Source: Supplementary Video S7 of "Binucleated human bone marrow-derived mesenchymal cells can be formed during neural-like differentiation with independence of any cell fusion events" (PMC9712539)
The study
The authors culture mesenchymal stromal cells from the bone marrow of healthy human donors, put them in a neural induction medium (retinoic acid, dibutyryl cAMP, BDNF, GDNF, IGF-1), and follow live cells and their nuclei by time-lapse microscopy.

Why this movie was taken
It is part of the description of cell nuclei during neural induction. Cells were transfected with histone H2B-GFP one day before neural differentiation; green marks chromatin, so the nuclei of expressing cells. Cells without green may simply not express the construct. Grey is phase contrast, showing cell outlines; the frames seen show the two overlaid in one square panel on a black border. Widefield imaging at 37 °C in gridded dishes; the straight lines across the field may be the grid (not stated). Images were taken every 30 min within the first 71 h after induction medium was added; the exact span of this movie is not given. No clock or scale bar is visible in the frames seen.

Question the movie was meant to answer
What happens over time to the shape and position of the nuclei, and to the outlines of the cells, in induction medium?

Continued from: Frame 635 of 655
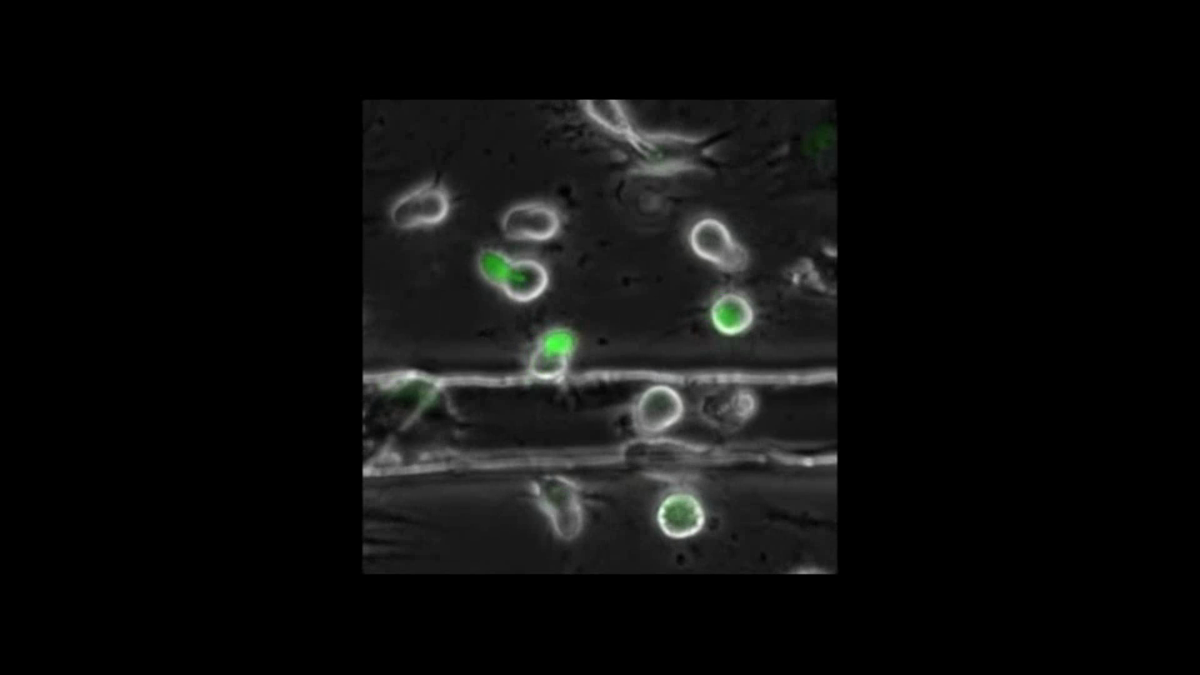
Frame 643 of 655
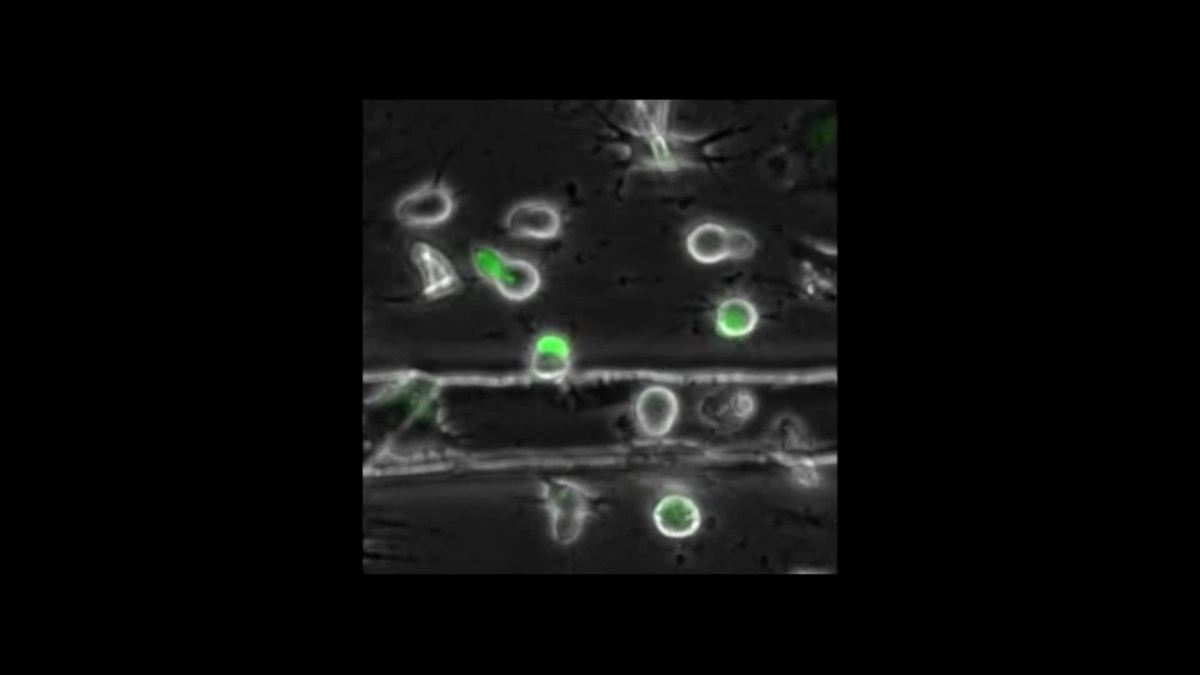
The central nucleus is partly drawn back from its lobe, so its near-exit from the soma was reversible. Within one image step (about 30 min) the compact oval becomes a broad cap over the soma, with a concave inner edge, while the cell stays by the grid line and the oblique lobe merges into a rounder outline. Relaxing cortical squeeze probably lets nucleus and cytoplasm share the space again. The cap recalls the earlier crescents, and the chromatin is still one mass.

The teardrop cell's lobe swings up to the horizontal and keeps its neck, whereas the former crescent cell's nucleus barely shifts, so neighbours remain unsynchronised.

A wedge-shaped, ridged body without H2B-GFP appears beside that cell. It probably crawled or drifted in, since its labelled neighbour has not divided. On the lower grid line, the raised unlabelled cell fades almost to nothing, having either spread very thin or detached; a granular body now lies farther along that line and could be its remains.

The topmost cell's forked process is now several parallel strands over the branched cell. The overlap has outlasted the bead, which modestly favours adhesion, but the changing form fits provisional stromal protrusion as well as a neurite.

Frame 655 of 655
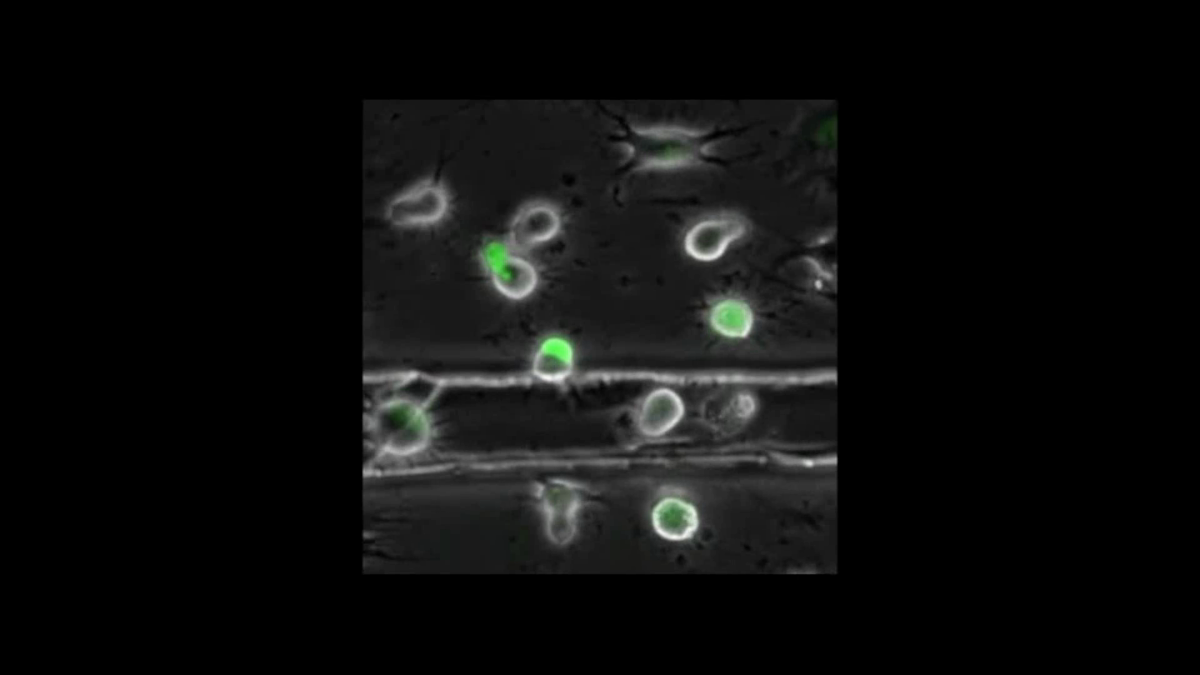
Rounding and detachment continue to the end, all within one image step (about 30 min). The weakly labelled cell spread between the grid lines snaps into a haloed sphere with fine radiating fibres, a tether to the grid and a compacted nucleus, probably as cortical tension overcomes failing adhesions. The topmost cell's strands vanish from the branched cell, which keeps its processes and an oval nucleus along its axis; their contact was therefore not lasting, against the adhesion I favoured.

The former crescent cell's lobe and nucleus swing toward the unlabelled cell above, whose faint lobe again reaches down to it. The central cap merely tilts, and the round, weakly labelled cell below the grid scallops again, fitting recurrent blebbing. The ridged wedge is gone, so it was probably a visitor.

Overall, nuclei turn, squeeze and recover as cells round, lobe and respread, with no labelled division seen. Processes stay provisional; shape alone cannot establish neuronal identity.

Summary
Stromal cells begin spread and aligned, probably held flat by actomyosin tension and adhesions. The movie holds 79 images for about eight frames each, so at 30 min per image it spans 39 h; its start after induction is unknown. Most cells retract at different times within the first 11 h (frames 1–185), leaving compact bodies, many with thin processes. Nuclei stay smooth ovals where axial tension probably persists. After rounding they tilt, turn, fold into crescents or become waisted, often within 30 min, and the central nucleus's projected area falls to about half (frames 1–411), as expected if flattening tension is lost. That nucleus goes from oval to creased, smooth, cupped and capped. The first lobes appear at about 3–6 h; later, rounded cells carry lobes around their margins, some containing the nucleus, while somas largely stay in place. Microtubule motors and cortical forces are candidate drives, and whole-cell rolling is not excluded. Some cells respread and others round up until the end. No labelled nucleus visibly divides.

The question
The movie answers this partly. Nuclear shape and position change repeatedly and largely reversibly. Ovals become crescents, caps and dumbbells (frames 1, 151, 369, 569), and nuclei turn, enter lobes and return (frames 411–511, 623–643). Outlines go from broad and flat to spherical, lobed or branched (frames 1, 185, 369, 655). Nuclear elongation follows respreading in the branched cell (frames 335, 619), but this is correlation. Two-dimensional widefield images cannot separate true reshaping from tilt. The movie has no uninduced control or neuronal marker, so it alone cannot show that induction caused these changes or that any cell became neuronal. In later work on similar cultures, nuclei in non-induction medium did not change shape or raise protrusions [PMC10848534], which supports an effect of the medium.

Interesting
First, lobes with necks persist for hours and travel around the soma. In the former crescent and notched cells the nucleus fills them, so nuclear movement may raise them; similar protrusions are almost devoid of actin filaments [PMC10848534]. The teardrop cell's faint signal instead stays in its soma, so its pouch may lack a nucleus, though that signal could be autofluorescence. I am confident of the movement, not its cause. Nuclei in that study moved at 0.66 µm/min on average, so images 30 min apart may also mistake direction. Faster three-dimensional imaging of nucleus, actin and tubulin, with myosin, dynein or microtubule inhibition, would separate these.

Second, the central nucleus repeatedly hollows around a dark, round region, then fills out. A centrosome-centred body may indent it; I have low confidence in this. In retinoic-acid-treated HL-60 cells, nuclear lobulation needs microtubules, and lobes often surround the centrosomal region [PMC516025]. Centrosome and lamin labels with confocal stacks, plus microtubule depolymerisation, would test it here.

Third, a granular body settles between the grid lines at frame 577 and remains to the end. The raised cell on the lower line is still present then and fades only at frames 635–655, so it is not that body's source. Each could reflect death or detachment, or, for the raised cell, thin respreading. I am confident only of the appearance and the fading. Caspase and membrane-integrity dyes, with an uninduced control, would show whether death accompanies rounding.

